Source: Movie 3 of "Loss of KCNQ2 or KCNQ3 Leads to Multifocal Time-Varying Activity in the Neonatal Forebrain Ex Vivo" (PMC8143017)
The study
The authors cut acute 300 µm horizontal brain slices from mouse pups (postnatal days 4-7), with or without Kcnq2 in forebrain excitatory neurons or Kcnq3 throughout the body, and compare spontaneous activity by wide-field calcium imaging.

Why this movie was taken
It tests the contribution of fast synaptic transmission. The slice is from a Pyr:Kcnq2 mouse (Emx1-Cre, Kcnq2 deleted from excitatory neurons). Cre-expressing cells carry the calcium sensor GCaMP5G (brighter when calcium rises) and td-Tomato; the movie is a single greyscale panel, taken here to be the GCaMP signal. The bath contains PTX (blocks GABAA receptors), D-APV (NMDA receptors) and NBQX (AMPA receptors); the matching experiments used 8 mM extracellular potassium to raise excitability. Recordings were 300 s at 20 frames/s, 6 µm per pixel; the movie plays at 5× speed. No clock or scale bar is visible in the two frames supplied, and how much of the recording is shown is not stated.

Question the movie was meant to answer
With fast synaptic transmission blocked, is there calcium activity in a slice lacking Kcnq2 in excitatory neurons, and if so, where and with what time course?

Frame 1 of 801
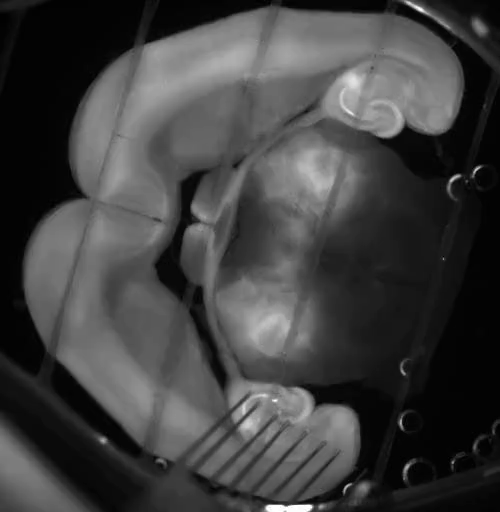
The slice holds both cerebral hemispheres of a newborn mouse, with neocortex arching around the striatum, a hippocampus at the caudal end of each hemisphere, and thalamus between them. Excitatory neurons of the Emx1 lineage carry the sensor, so cortex and hippocampus glow while the striatum, built mostly of other lineages, is dimmer. The bright thalamic patches are probably labelled corticothalamic axons. In the hippocampus, tightly packed cell bodies form two interlocking bright curves, probably CA3 near the fimbria and the dentate granule layer.

In the neonatal forebrain, synapses normally help recruit neurons into shared bursts. KCNQ2 channels pass the M-current, a slow potassium current that opens near threshold and restrains repetitive firing. These excitatory neurons lack KCNQ2, and the drugs block AMPA, NMDA and GABAA receptors. The test is whether intrinsic excitability, helped by raised potassium if used here, still produces calcium activity. Any synchrony would then need another route, such as gap junctions, local potassium build-up or field effects.

For now, no region can be called active. A bright patch sits at the end of the presumed CA3 curve in one hippocampus, and the other has a similar patch, partly hidden by a pronged device that is probably an electrode array. The match suggests densely labelled tissue, but a calcium rise already under way is not excluded; only change over time will tell.

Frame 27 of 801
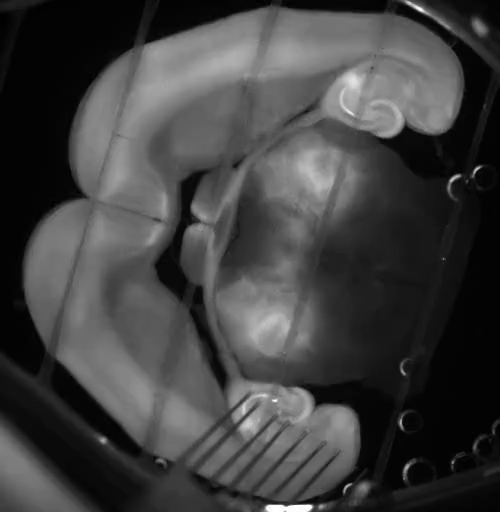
The midline cortex is raising its calcium while fast synapses are blocked, the first sign of activity in this slice. In both hemispheres, a narrow band of Emx1-lineage tissue facing the midline, just in front of the callosum (probably deep cingulate cortex or a neighbouring medial strip), brightens step by step. The lower hemisphere's band was already faintly visible at the start, and its partner across the fissure soon joins it.

This ramp outlasts any single GCaMP spike transient, so it probably sums sustained or repeated firing by many cells. Losing KCNQ2 could favour such firing by weakening the M-current, but one mutant slice cannot show that. The two sides need no AMPA-driven callosal relay: equally excitable strips could rise independently, or share potassium build-up. Metabotropic glutamate receptors also remain unblocked.

The bright hippocampal patch holds steady, which favours strong sensor expression over a developing calcium rise, though a sustained elevation remains possible.

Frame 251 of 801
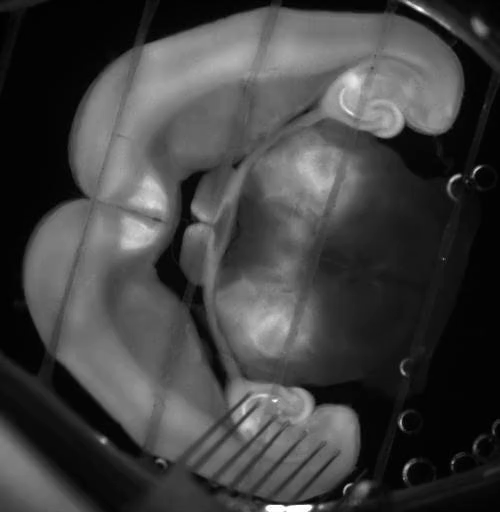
The midline cortex is recruiting new tissue: calcium activity spreads slowly forward from the callosal edge in both hemispheres, with AMPA, NMDA and GABAA receptors blocked. Each band widens steadily into a wedge along the fissure. Most tissue behind the advancing edge stays bright, so these neurons hold their calcium high, but the callosal edge, recruited first, has already lost about a third of its rise.

The advance takes hundreds of movie frames to cross a millimetre or less, far slower than waves carried by fast synapses in other cortical preparations. Extracellular potassium could creep this way: firing cells release it, it depolarizes their neighbours, and without KCNQ2 little M-current opposes them. Gap junctions, metabotropic signalling or a graded excitability remain possible. The spread makes a fixed strip of unusually excitable cells a less complete explanation than I suggested earlier.

Inside each wedge a faster rhythm has appeared. A thin superficial strip, just under the dim tissue lining the fissure (probably layer 1), pulses about every 27 frames, so neurons or their dendrites there keep firing together without fast synapses. The two sides pulse out of step although their fronts keep close pace, which argues against tight coupling across the fissure.

Lateral neocortex shows no rise. One dentate gyrus shows only a faint first rise inside its curl.

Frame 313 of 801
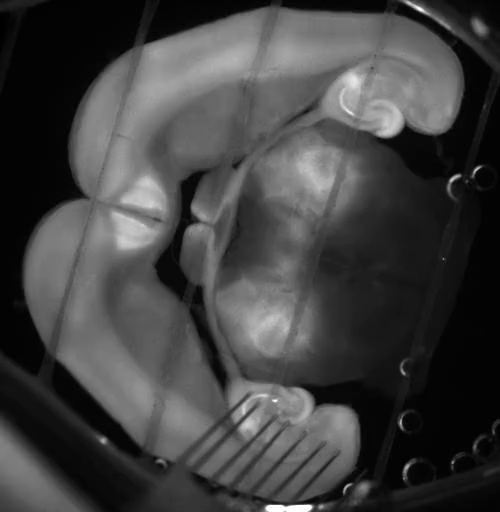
The midline cortex keeps recruiting tissue forward along the fissure while its oldest part recovers. Both wedges lengthen gradually and without a jump, so the advance looks like continuous local recruitment, although superficial pulses run on behind it. The callosal edge has lost about half its rise, while tissue nearer the front holds its calcium high: each patch seems to stay active for a limited time. The deep borders toward the white matter barely move, which suggests that the process stays within grey matter. Local potassium build-up would fit this creeping spread with fast synapses blocked, though gap junctions or metabotropic signals could also contribute. The dimmer strip along the fissure is probably layer 1, where cell bodies are sparse.

One hippocampus is now clearly responding. The dentate gyrus, faintly active inside its curl before, brightens there first, probably in the hilus or inner granule layer, and its outer rim follows by the end of the interval. Cortex between this site and the midline stays steady, which points to a second local start instead of arrival of the midline wave. The bright patch near presumed CA3 does not change.

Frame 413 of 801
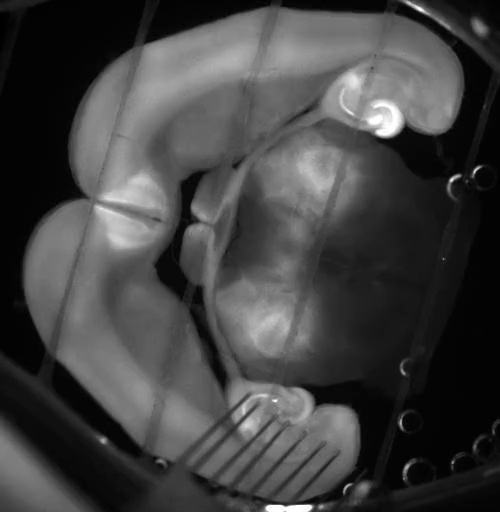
The dentate gyrus of one hippocampus has now become a second centre of sustained activity. After its start inside the curl, the rim, probably the granule layer, overtakes it along its whole length. A compact spot then ignites at the mouth of the curl, probably in the hilus, and stretches toward presumed CA3, all building over tens of movie frames without falling back. The main CA3 curve barely changes. Dentate mossy fibres normally excite CA3 through AMPA receptors, so this confinement fits the NBQX block and favours local spread. The opposite hippocampus shows no clear rise, so a susceptible region need not fire at the same time on both sides.

At the midline, the active zone reaches the front of the fissure in both hemispheres, while the callosal end has lost about three quarters or more of its rise. The midline event is therefore a travelling band of activity, recovering behind as it recruits ahead. The tissue beside the fissure leads and deeper layers lag, giving an oblique front. Superficial neurons or their dendrites may be recruited more easily, or potassium may build up more there; the same superficial tissue also keeps pulsing. Lateral neocortex still shows no comparable rise.

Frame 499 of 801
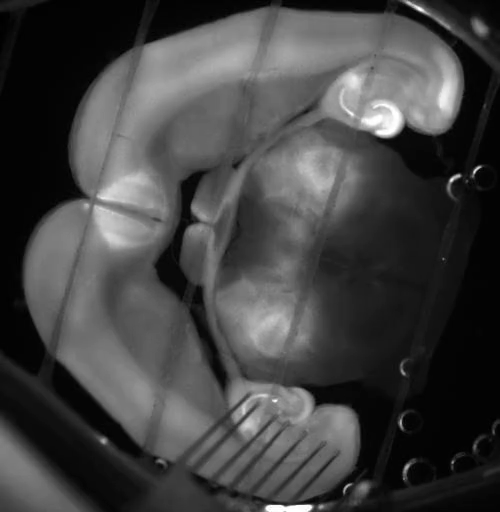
A third region has now joined: the caudal cortex behind the active dentate gyrus, probably entorhinal cortex, raises its calcium from a small local focus. The signal then runs along a band just beneath a dim outer strip, probably layer 1, some twenty times faster than the midline front, so superficial-layer neurons are recruited sideways much more readily than deeper ones. Dense packing or local gap junctions could favour this, as could layer differences in potassium clearance or excitability. Entorhinal cortex normally drives the dentate through glutamatergic perforant-path synapses, but here dentate activity came first and those fast synapses are blocked. Faint patches between the two appear only after the entorhinal focus, so a separate local start is more likely than relay.

The dentate stays bright, and its hilar signal reaches further toward presumed CA3, whose main curve remains unchanged. At the midline, deeper layers catch up toward the front, rounding out the oblique edge, while the callosal end is almost back to its starting level. In the array-side hemisphere a small superficial focus lights up just beyond the front of the fissure, so the front is starting to turn onto the frontal pole. The opposite caudal cortex shows no matching rise, though the array partly covers it.

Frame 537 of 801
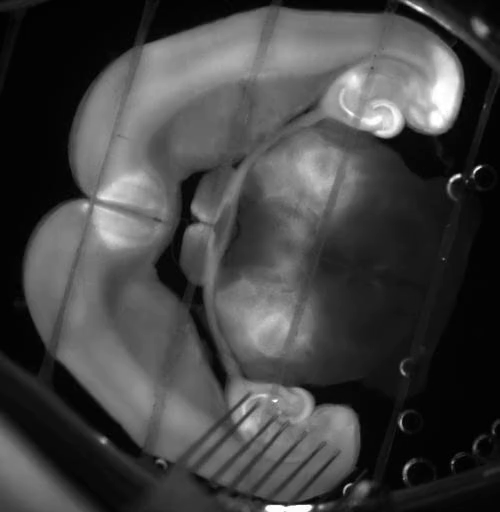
The caudal cortex, probably entorhinal, is now recruiting through its depth as well as along its layers. The superficial band intensifies and thickens inward, with deeper tissue joining late, as at the midline, so slow deep recruitment may be a shared rule. Toward the tip nearest the dentate, a second compact focus lights up partway through the interval, possibly in parasubiculum or medial entorhinal cortex. A dimmer gap separates it from the main band, so it could be another local start, or potassium reaching a more excitable cluster first. With fast synapses blocked, either is likelier than ordinary relay.

The dentate's outer rim is beginning to dim while its hilar end stays bright, so the dentate now follows the rear midline into recovery. Calcium extrusion, sodium-channel inactivation or pump-driven recovery could contribute; bleaching alone fits poorly with so local a decline. Each region thus seems to keep its own time course.

The array-side frontal focus brightens in pulses, like the superficial strips along the fissure. The patch at presumed CA3 is only just beginning to brighten. Lateral neocortex and the opposite hippocampal region show no rise.

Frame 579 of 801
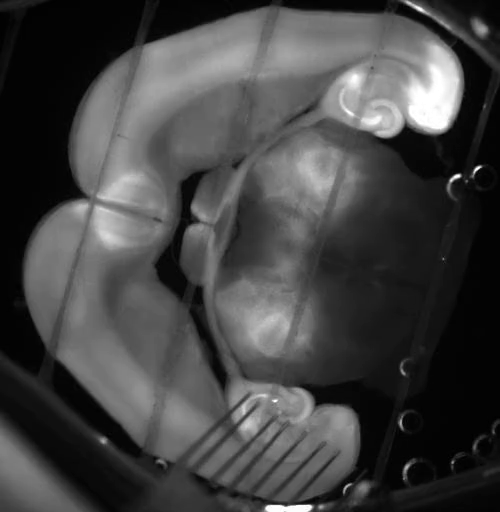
The caudal cortex is now recruited through most of its depth. The compact focus near the dentate enlarges, patches beside it light up, and within tens of movie frames they merge with the main entorhinal band. Deeper tissue then fills toward the white matter but not into the dentate. Scattered patches switching on ahead of the merger fit shared potassium build-up pushing the most excitable neurons over threshold first, though gap junctions could also contribute. The signal saturates there, so further calcium rises would be hidden.

Meanwhile, earlier sites are recovering. The dentate rim dims further and its hilar signal begins to weaken. At the midline, the callosal end is back at its starting level and tissue near the fissure fades while a deeper arc stays bright, so late-recruited layers also recover late. Because one area dims as another rises, bleaching or a general loss of slice health is unlikely; local pumping, calcium extrusion or depolarization block are plausible.

Two new sites are growing. The patch at presumed CA3 clearly brightens, though the thin cell curve does not, so this patch is active and not just densely labelled. The array-side frontal focus widens along the superficial layers, still pulsing. Lateral neocortex and the opposite caudal cortex remain steady.

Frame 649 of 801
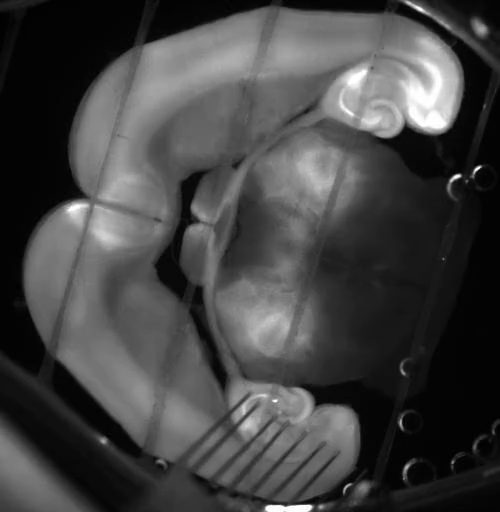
Recovery now dominates the caudal cortex, and it follows the order of recruitment. The probable entorhinal superficial layers, recruited first, dim first, leaving a deeper arc and the late-joining tip near the dentate bright. The dentate fades further. Each patch of tissue therefore seems to run its own slow cycle of sustained calcium followed by recovery, probably through ion pumping and calcium extrusion; depolarization block could also end firing.

The two midline zones have parted ways. One hemisphere's wedge fades to about half its rise or less, while the other keeps a deep bright arc and recruits more superficial tissue around the bend onto the frontal pole. Any exchange across the fissure is thus too weak to lock the sides together, favouring local spread in each. The pole's superficial tissue now swells and dims in large pulses about every 25 frames, so these neurons fire in repeated group bursts on top of the slow recruitment.

The patch at presumed CA3 brightens further and lengthens along the cell layer, away from the dentate, and the thin CA3 curve itself begins to rise. At the other edge of the active caudal cortex, neighbouring temporal cortex also starts to brighten. Both suggest slow local spread into adjoining tissue.

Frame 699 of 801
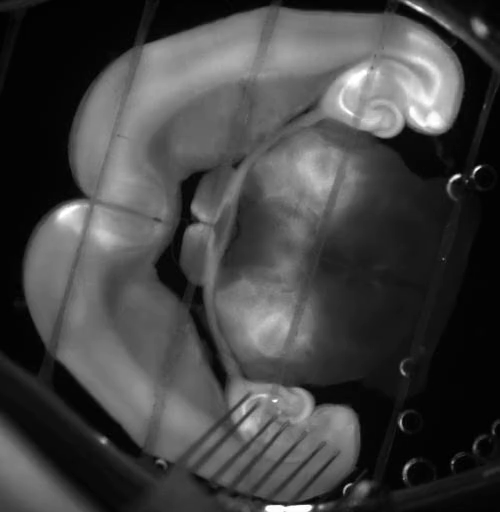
Recovery continues in the caudal cortex while one frontal pole is still recruiting, so activity is moving between regions and not ending everywhere at once. In the probable entorhinal cortex, the superficial layers and then the flanks of the deep arc lose calcium gradually, leaving a thin deep band. The compact focus at the tip, among the later sites to join, stays brightest. This decline over tens of movie frames fits slow ion clearance and calcium extrusion better than a sudden network shut-off. On the far side, activity creeps on into neighbouring temporal cortex.

In the hemisphere whose midline wedge persisted, the deep arc shrinks while the superficial zone creeps further around the frontal pole in strong pulses. Each pulse starts near the leading edge and sweeps back toward the fissure, so the most recently recruited neurons seem to set the rhythm. In hippocampal slices given 4-AP, a slow-moving source likewise launches faster waves and survives NMDA block (PMC5784157), though both move much faster there. The opposite wedge does not reignite, perhaps because it is refractory.

The patch at presumed CA3 stays bright and edges further along the cell layer, and the thin CA3 curve brightens, supporting slow activity there. The dentate stays dim, and the rest of lateral neocortex remains quiet.

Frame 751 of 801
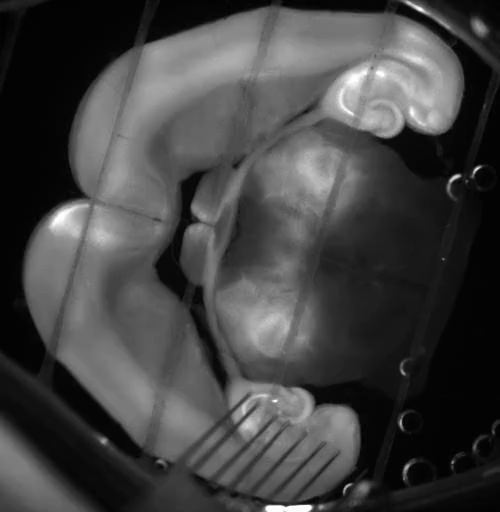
The hippocampal activity is moving into a new field. Beyond the patch at presumed CA3, a compact stretch of the same cell layer, probably CA1, lights up strongly, while the part behind it begins to dim and the thin CA3 curve stays bright. The step along the layer is as slow as the midline front. CA3 axons normally excite CA1 through AMPA and NMDA receptors, which are blocked, so local spread is likelier than ordinary relay. A fall behind a moving front confirms that the patch was active, though some glow probably reflects dense labelled cells.

The caudal cortex is well into recovery. The compact focus at the tip, brightest until now, loses most of its signal, and the deep band fades along its lower limb. Its upper limb and the neighbouring temporal cortex, recruited last, stay bright, so recovery still broadly follows recruitment, as expected if each patch restores its own ions and calcium.

Recruitment continues at one frontal pole, where the pulsing superficial zone creeps a little further around the bend as the deep midline arc weakens. The front still hugs the outer layers, so spread seems easier along them than inward. The opposite midline, the dentate and the rest of lateral neocortex show no new rise; recovered areas have not reignited, which fits a long refractory period.

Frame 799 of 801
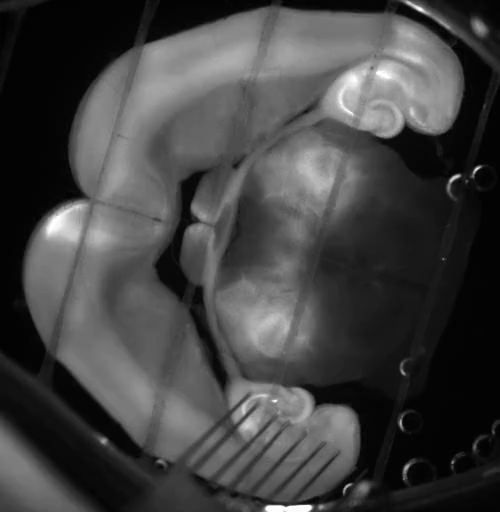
The frontal pole is now recruiting deeper cortex. Its superficial zone thickens inward, still pulsing about every 26 frames, while its edge creeps only slightly further around the bend. My remark that spread hugs the outer layers therefore described an early stage: here, as in the caudal cortex, deeper tissue joins later. Nearer the callosum, the older deep midline arc keeps fading, so recruitment and recovery still run side by side.

In the hippocampus, probable CA1 reaches its strongest signal and extends as a short band along the cell layer, while the older patch behind it dims and the thin CA3 curve stays bright. The compact focus at the caudal tip returns to its starting level, but the upper deep arc and the neighbouring temporal cortex are only partly recovered. No recovered region reignites.

With AMPA, NMDA and GABAA receptors blocked, this slice still produces slow calcium activity in separate limbic and medial areas, each spreading locally and then recovering, with faster pulses in superficial medial and frontal tissue. Intrinsic excitability without KCNQ2 plus potassium build-up could explain this, though gap junctions, field effects and metabotropic signals remain possible. One mutant slice cannot show that KCNQ2 loss is the cause; that needs matched controls.

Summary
Excitatory neurons lacking KCNQ2 stay active in several regions while AMPA, NMDA and GABAA receptors are blocked. Movie 2 of the same paper has 1501 frames, which fits a full 300 s at about 0.2 s per frame; at that rate these 801 frames cover about 160 s. Calcium rises first in midline cortex of both hemispheres (by frame 27, ~5 s). It creeps forward as wedges and reaches the front of the fissure by frame 413 (~82 s), while the callosal end is already recovering from frame 251 (~50 s). One dentate gyrus starts faintly by about frame 240 (~48 s), inside its curl, then its rim; probable entorhinal cortex behind it follows by frame 499 (~100 s), both in the hemisphere without the array. Each patch holds its calcium high, then recovers roughly in the order it was recruited. The patch at presumed CA3 joins by frame 579 (~116 s), and probable CA1 beyond it by frame 751 (~150 s). The array-side frontal pole lights up by frame 499 and is still recruiting at the end. Superficial tissue along the fissure and at this pole also pulses about every 26 frames (~5 s). Local potassium build-up would fit the slow spread, but was not measured.

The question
Yes: this slice shows clear calcium activity with fast synaptic transmission blocked. It occurs in midline cortex on both sides and the array-side frontal pole, and in the dentate, presumed CA3 and CA1, probable entorhinal cortex and the adjoining edge of temporal cortex in the other hemisphere. Each region rises over tens to hundreds of frames, spreads locally and recovers; no recovered region starts a second slow cycle, but superficial midline and frontal tissue pulses throughout its active period. The rest of lateral neocortex and the array-side hippocampus and caudal cortex stay flat. That silence is not just hidden by the array: Movie 2, which appears to show the same slice and whose caption gives 8 mM potassium and names no blockers, has large rises there and waves across lateral neocortex. Frames 251, 413, 499, 579, 751 and 799 show the main steps here. The movie answers presence, place and relative time course clearly for this one slice; absolute timing is inferred. It cannot show that KCNQ2 loss is the cause, or that the block was complete. Brief single-cell events could be missed at this scale.

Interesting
1. Midline activity advances only about 0.2 mm per minute at the stated 6 µm per pixel. That scale would make the whole forebrain under 3 mm wide, so the movie was probably reduced; a forebrain near 8 mm wide gives 0.5–0.7 mm per minute. Either is slower than spreading depolarization, at 1.7–9.2 mm per minute (PMC9410770). Movie 2's midline front runs at a similar pace on one side and about twice as fast on the other, if frame intervals match, so this creep hardly needs fast synapses. Confidence is moderate. Potassium-sensitive and DC electrodes would test a potassium wave, then tetrodotoxin, gap-junction blockers and metabotropic antagonists.

2. Pulses about every 26 frames ride on the slow recruitment in superficial midline and frontal tissue. At the pole each starts near the leading edge and sweeps back toward the fissure, far faster than the front moves. A slow-moving source that launches faster waves is known from hippocampal slices in 4-AP (PMC5784157). I am sure of the rhythm and fairly sure of the direction; the cause is open. Field recordings at the pole with gap-junction block, and slice cuts across the superficial layers, would test coupling.

3. The midline sides start together, but their superficial pulses run out of step, and later one wedge fades while the array side invades the frontal pole. Shared excitability could set the start while local conditions set rhythm and extent. In Movie 2 both frontal poles are invaded, so the failure here is not fixed anatomy. Cutting along the fissure and imaging repeated episodes, with the array on alternate sides, would help.

